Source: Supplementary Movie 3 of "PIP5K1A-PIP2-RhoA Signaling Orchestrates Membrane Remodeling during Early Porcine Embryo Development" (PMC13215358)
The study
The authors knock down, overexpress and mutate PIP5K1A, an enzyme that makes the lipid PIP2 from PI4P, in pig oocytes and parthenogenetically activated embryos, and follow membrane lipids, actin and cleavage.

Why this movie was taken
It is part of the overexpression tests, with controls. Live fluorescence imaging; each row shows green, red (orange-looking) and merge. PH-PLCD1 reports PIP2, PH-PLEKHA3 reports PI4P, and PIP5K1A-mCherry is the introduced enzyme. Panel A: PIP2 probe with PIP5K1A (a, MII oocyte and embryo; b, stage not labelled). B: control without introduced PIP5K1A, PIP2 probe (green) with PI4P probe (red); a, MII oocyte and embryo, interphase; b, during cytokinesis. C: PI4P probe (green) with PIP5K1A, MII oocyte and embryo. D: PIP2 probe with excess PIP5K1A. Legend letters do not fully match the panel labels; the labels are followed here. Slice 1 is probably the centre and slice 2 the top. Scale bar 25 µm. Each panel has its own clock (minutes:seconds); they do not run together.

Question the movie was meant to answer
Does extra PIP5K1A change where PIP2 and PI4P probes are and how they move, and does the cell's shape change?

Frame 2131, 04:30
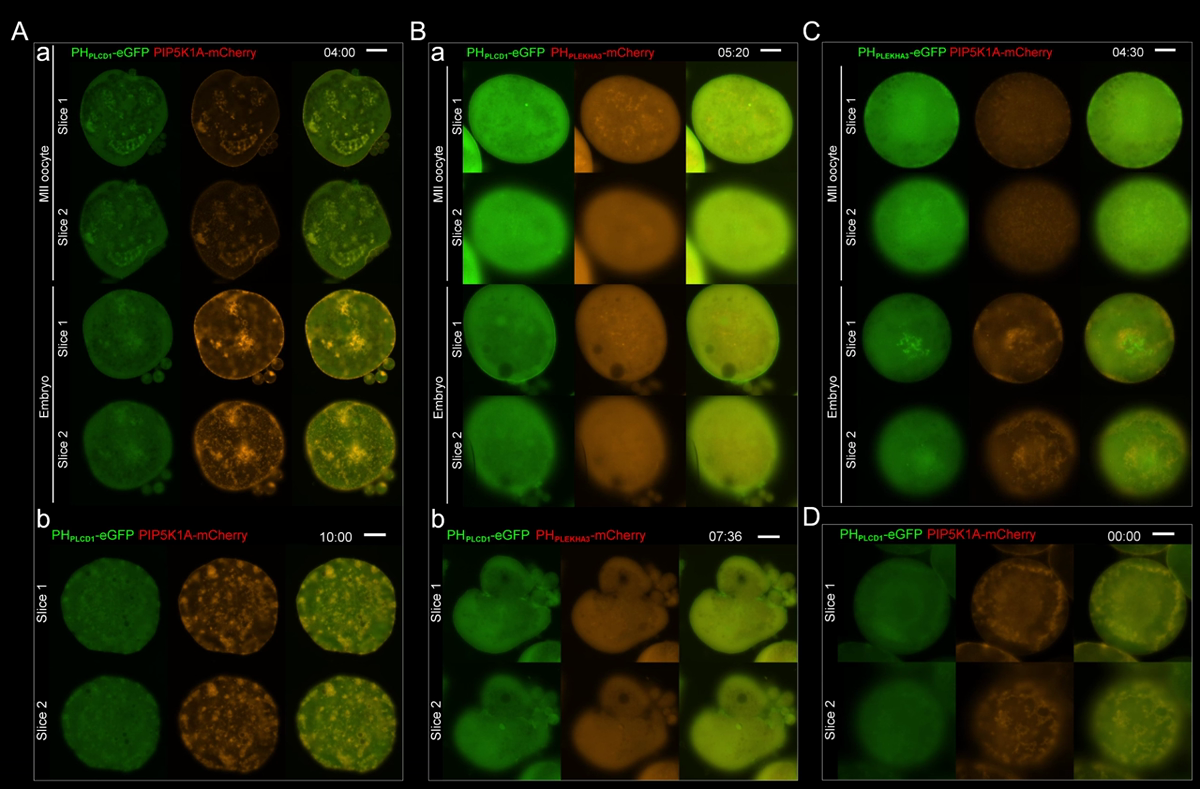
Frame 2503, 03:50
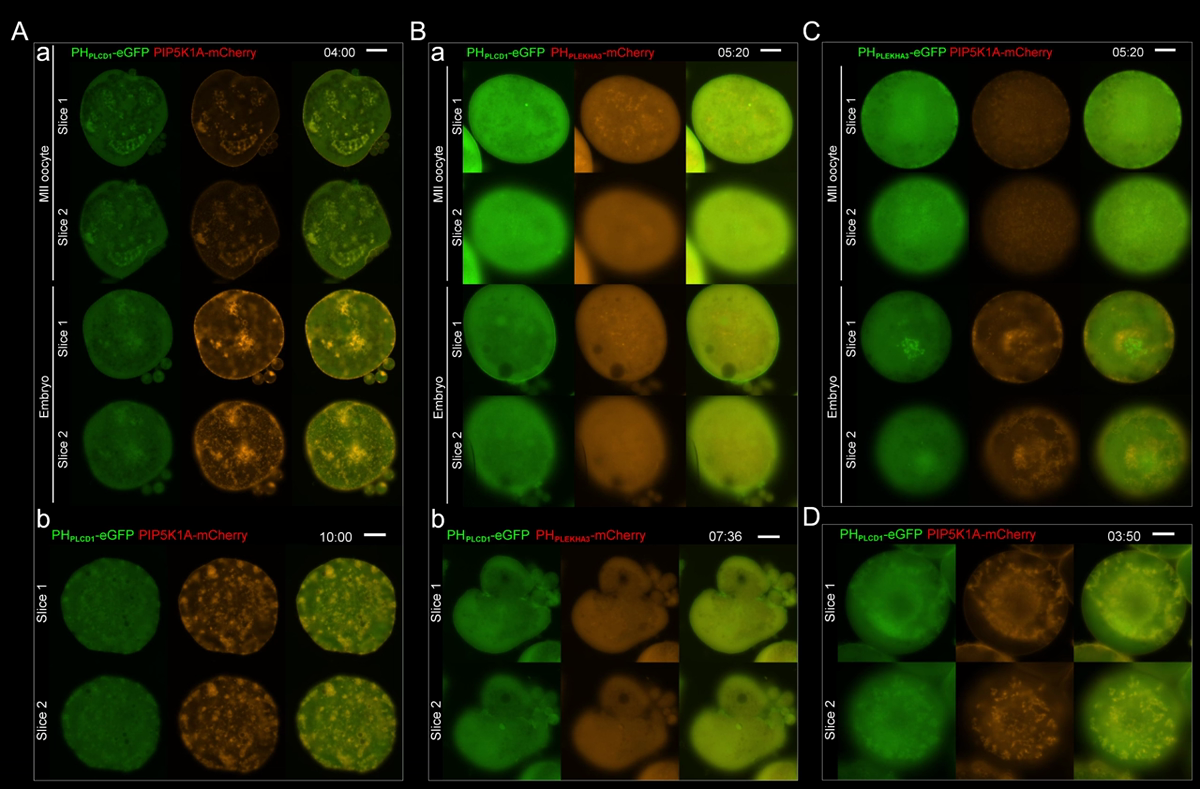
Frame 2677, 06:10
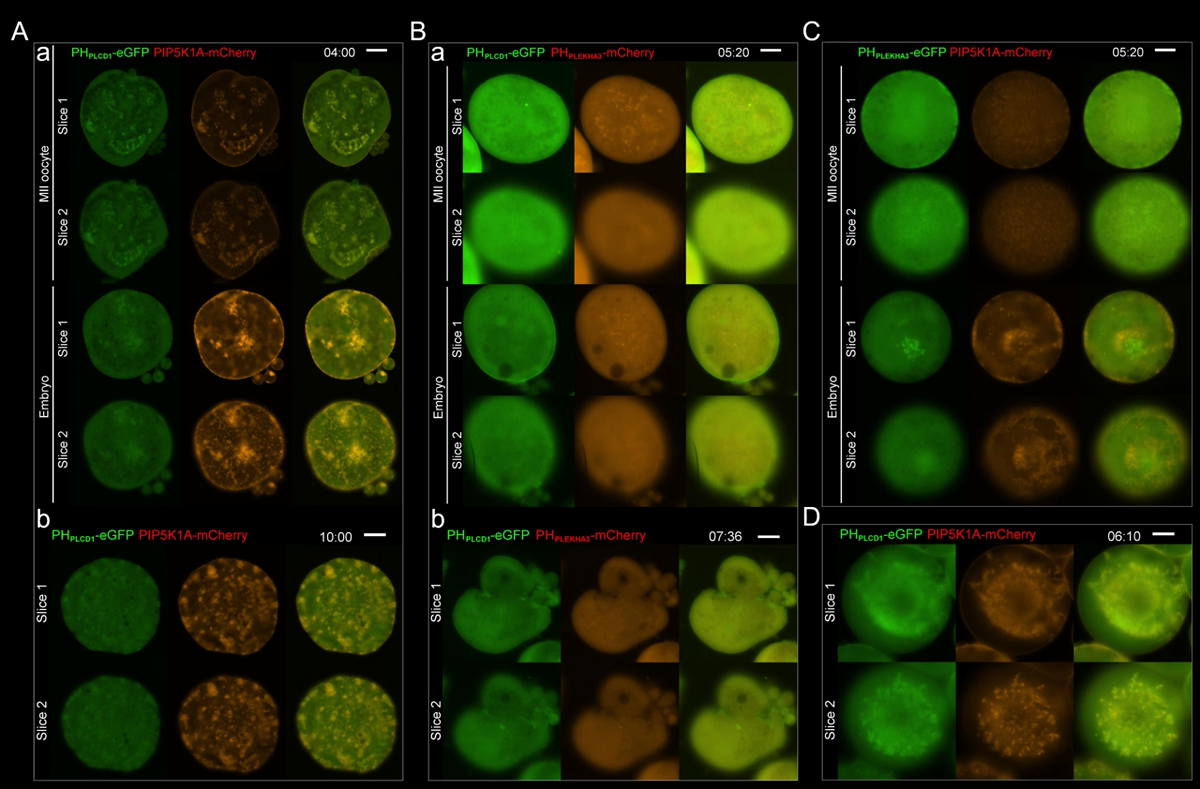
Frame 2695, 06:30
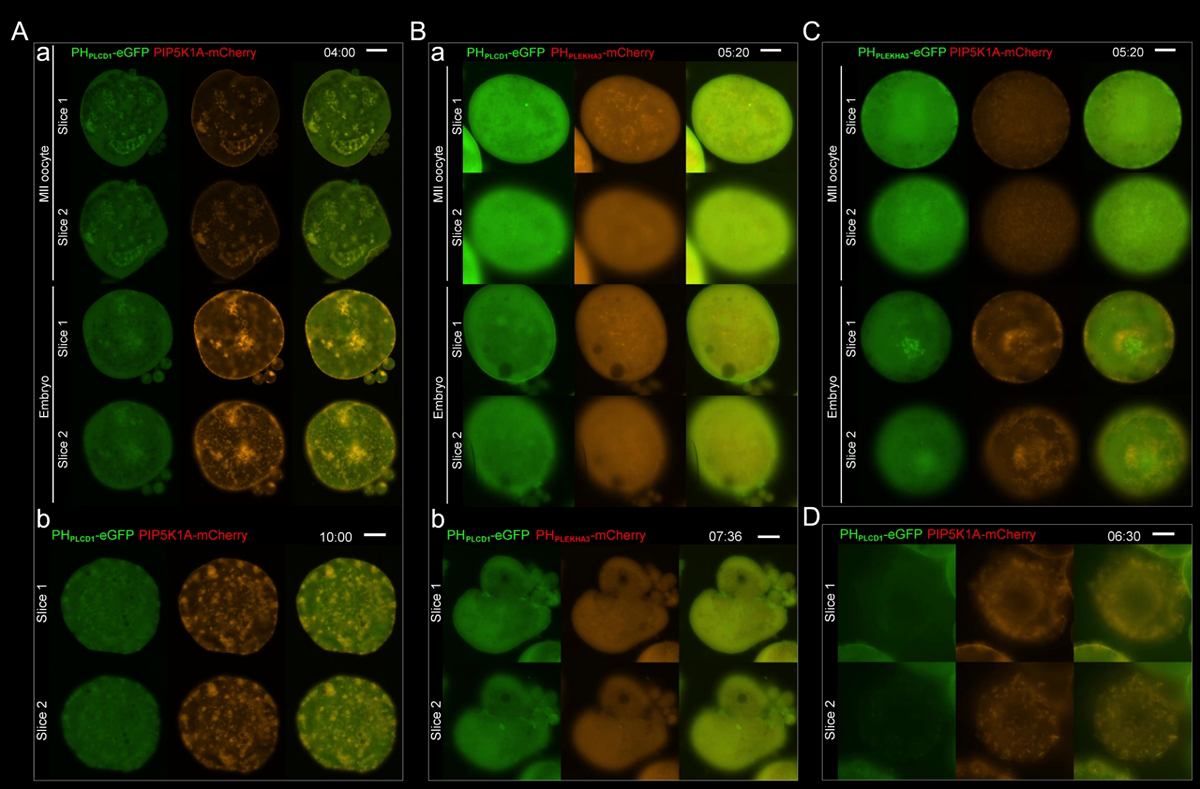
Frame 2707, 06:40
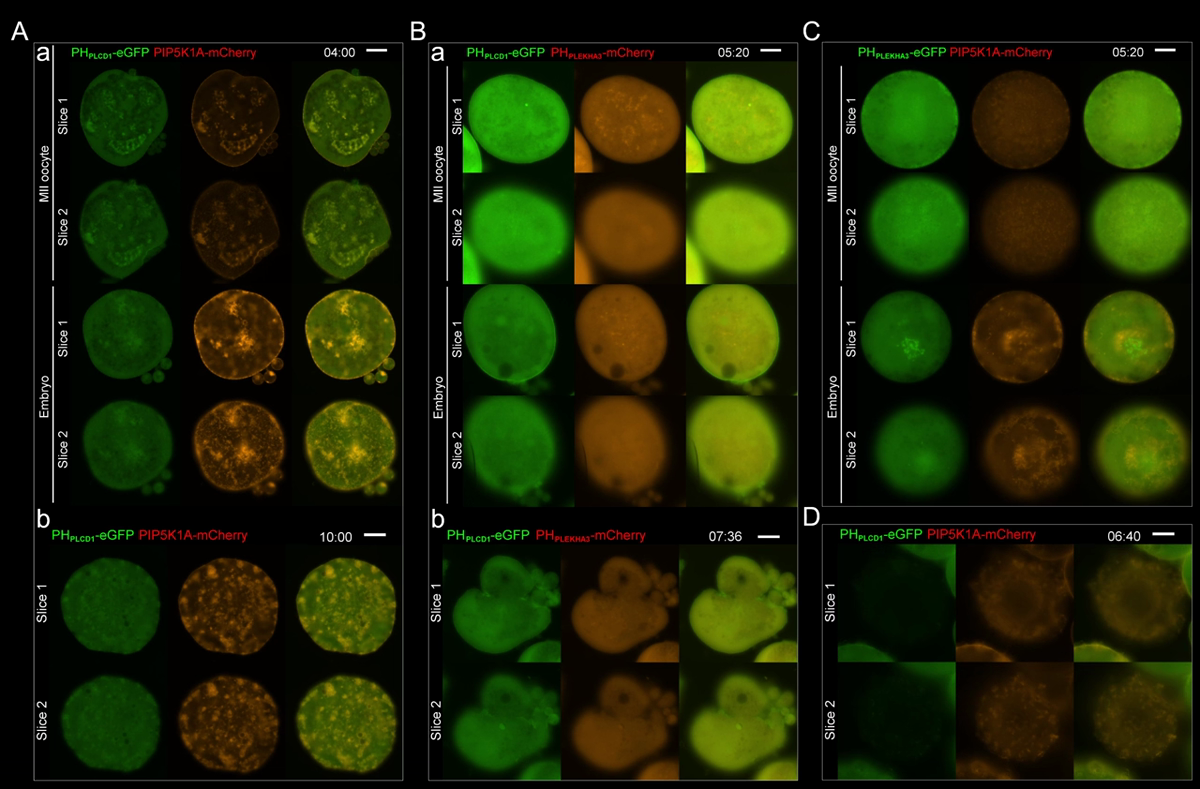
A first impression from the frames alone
The plasma membrane moves outward while the enzyme-rich layer moves inward, like a bleb around the whole cell. Seen: a PIP5K1A band close to the cell edge breaks into clusters that move inward until about 03:50 and then hold an irregular ring. Meanwhile the smooth, thin rim keeps expanding until about 06:10. The layer between them has few clusters but contains diffuse PIP2 probe. Known: in other cells PIP2 helps ERM proteins tie the plasma membrane to cortical actin, and losing these links lets the membrane lift off as a bleb filled with cytosol. Inference: this may be more than osmotic swelling. The enzyme-bearing membrane-cortex layer may have detached and contracted around the yolky interior while the bare membrane ballooned outward. PIP2 made at internal membranes could have drawn anchors away from the edge. Simple water entry, with organelles left behind in gelled cytoplasm, would look similar, and only one cell shows it.

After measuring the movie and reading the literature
Overdosed embryo's edge expands before it bursts
In one squeezed pig embryo given too much PIP5K1A (one of one filmed), the outer edge spread about 12% in radius over roughly six minutes, a clear layer widened mainly on one side of the cluster-rich interior, and the cell then burst; the paper already reports the expansion and death, and the mechanism is untested.

What is missing comes first. No channel here marks actin, myosin or an ERM protein, no z-stack gives volume, my measurement of control cells failed, and there is one cell and one event. The bleb mechanism therefore cannot be tested with this movie.

What can be seen is a cell in its last minutes. Its outer edge moves outward: circle fits give a radius rising from 49.0 to 55.1 px, about 12%, with residuals below 0.2 px. Growth is one-sided; the lower edge hardly moves.

The inward movement is less certain. Tracked enzyme clusters shift upward together by about 7 px and their pattern shrinks by about 5% (95% interval 2-8%). An optical-flow estimate finds no clear shrinkage. Only two of four sectors show the red edge moving clearly inward. Timing also conflicts: tracking puts shrinkage late, whereas the thresholded mass and the left edge move early and then hold, as the first reader said. The clear layer is mainly a lower-left crescent. Clusters on the right stay near the rim, strands at upper left let go late, and faint enzyme remains on the rim.

Then the cell bursts. Central green falls from 89 to 13 within a few frames, the medium flashes green, the one neighbour measured does not drop, and clustered enzyme stays in place. Green had risen beforehand, but so it had in the neighbour, so that rise is not a PIP2 signal of this cell.

The preparation matters. Cells were centrifuged, held in cytochalasin B, stripped of the zona and squeezed under a coverslip. A wider outline can mean flattening, swelling or both. Terminal spreading of a weakened cell, with a coherent vesicle-laden mass left behind, is the simplest account. Squeezing alone is not enough, because the neighbour keeps its edge. Whether enzyme dose was the cause is unknown. None of three other movies viewed shows a second example, and none holds another high-dose wild-type cell.

The authors already describe the event: bubbles move inward, the PIP2-poor membrane expands, contractile force is lost, and the embryo dies. They state that cortical tension was not measured. Figures 5, 6, 9 and S5 do not plot radii or rupture; Figure S8, which compares doses, I could not view. The nearest outside case opened is overactivated frog eggs, where the cortical layer contracts, the egg enlarges and its membrane fails. What remains is descriptive: a one-sided gap and a burst that leaves the enzyme scaffold behind, in one cell.

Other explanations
1. Whole-cell bleb: the membrane-cortex layer detaches and contracts (about 0.12). Needed tests not possible here: actin, myosin II, phospho-ERM, linker rescue. For: 5% contraction by tracking, mass and left-edge radii falling early then holding, strands following the rim then letting go. Against: flow shows no clear contraction; 2 of 4 sectors only; one-sided gap; enzyme still on the rim; prior cytochalasin.
2. The authors' full causal chain: vesicle internalisation depletes membrane PIP2, contractile force is lost, the membrane expands, the embryo dies (about 0.10 as the whole chain; overlaps the main explanation). For: text and Movie S3D legend. Against: clusters are already off the lower edge in the first frames, internalisation is not followed here, and cortical tension was not measured.
3. Focus, drift, splice or display artefact (about 0.03). For: shared translation, and green brightens in the neighbour too. Against: radius grows independently of centre with small residuals; slice 2 widens on its left, edge x 19 to 12, though it then stops; the neighbour is preserved at lysis.

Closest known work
Nearest: PMC13215358 (source; opened): same cell, membrane expansion, vesicle internalisation, lost contractility, death. Left as new: only radii, the one-sided gap, a small and method-dependent contraction, and lysis with enzyme scaffold retained.
Nearest outside: PMC11121189 (opened in passages): overactivated Xenopus eggs show irreversible cortical-layer contraction, larger egg size, nucleotide leakage and necrosis. Same combination of inward layer, larger cell and failed membrane; differs in species, trigger and timescale (within an hour), and no PIP5K1A.
Not opened, search openings only: PMC13083957 (blebs: membrane detaches from actin cortex), PMC4255193 (membrane-cortex adhesion and blebability), PMC5400502 (PIP2 in ezrin activation).

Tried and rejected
Red-channel circle fit: locked onto clusters instead of the rim. Thresholded cluster mass: shrank 40 to 33.5 px and held after about frame 2461, which favours the first reader's timing; treated as weak because the threshold merges and splits strands. Optical flow and template tracking disagree on contraction; both are reported. Control areas: masks touched the crop edge or neighbours, so control swelling is unmeasured. Movie S1C turns blank and was not counted as lysis. Green rise as a PIP2 increase: rejected because the neighbour rises equally. Times in a check are interpolated from two clock anchors, and the first kymograph tick is a formatting error for a small negative time; frame numbers are used.

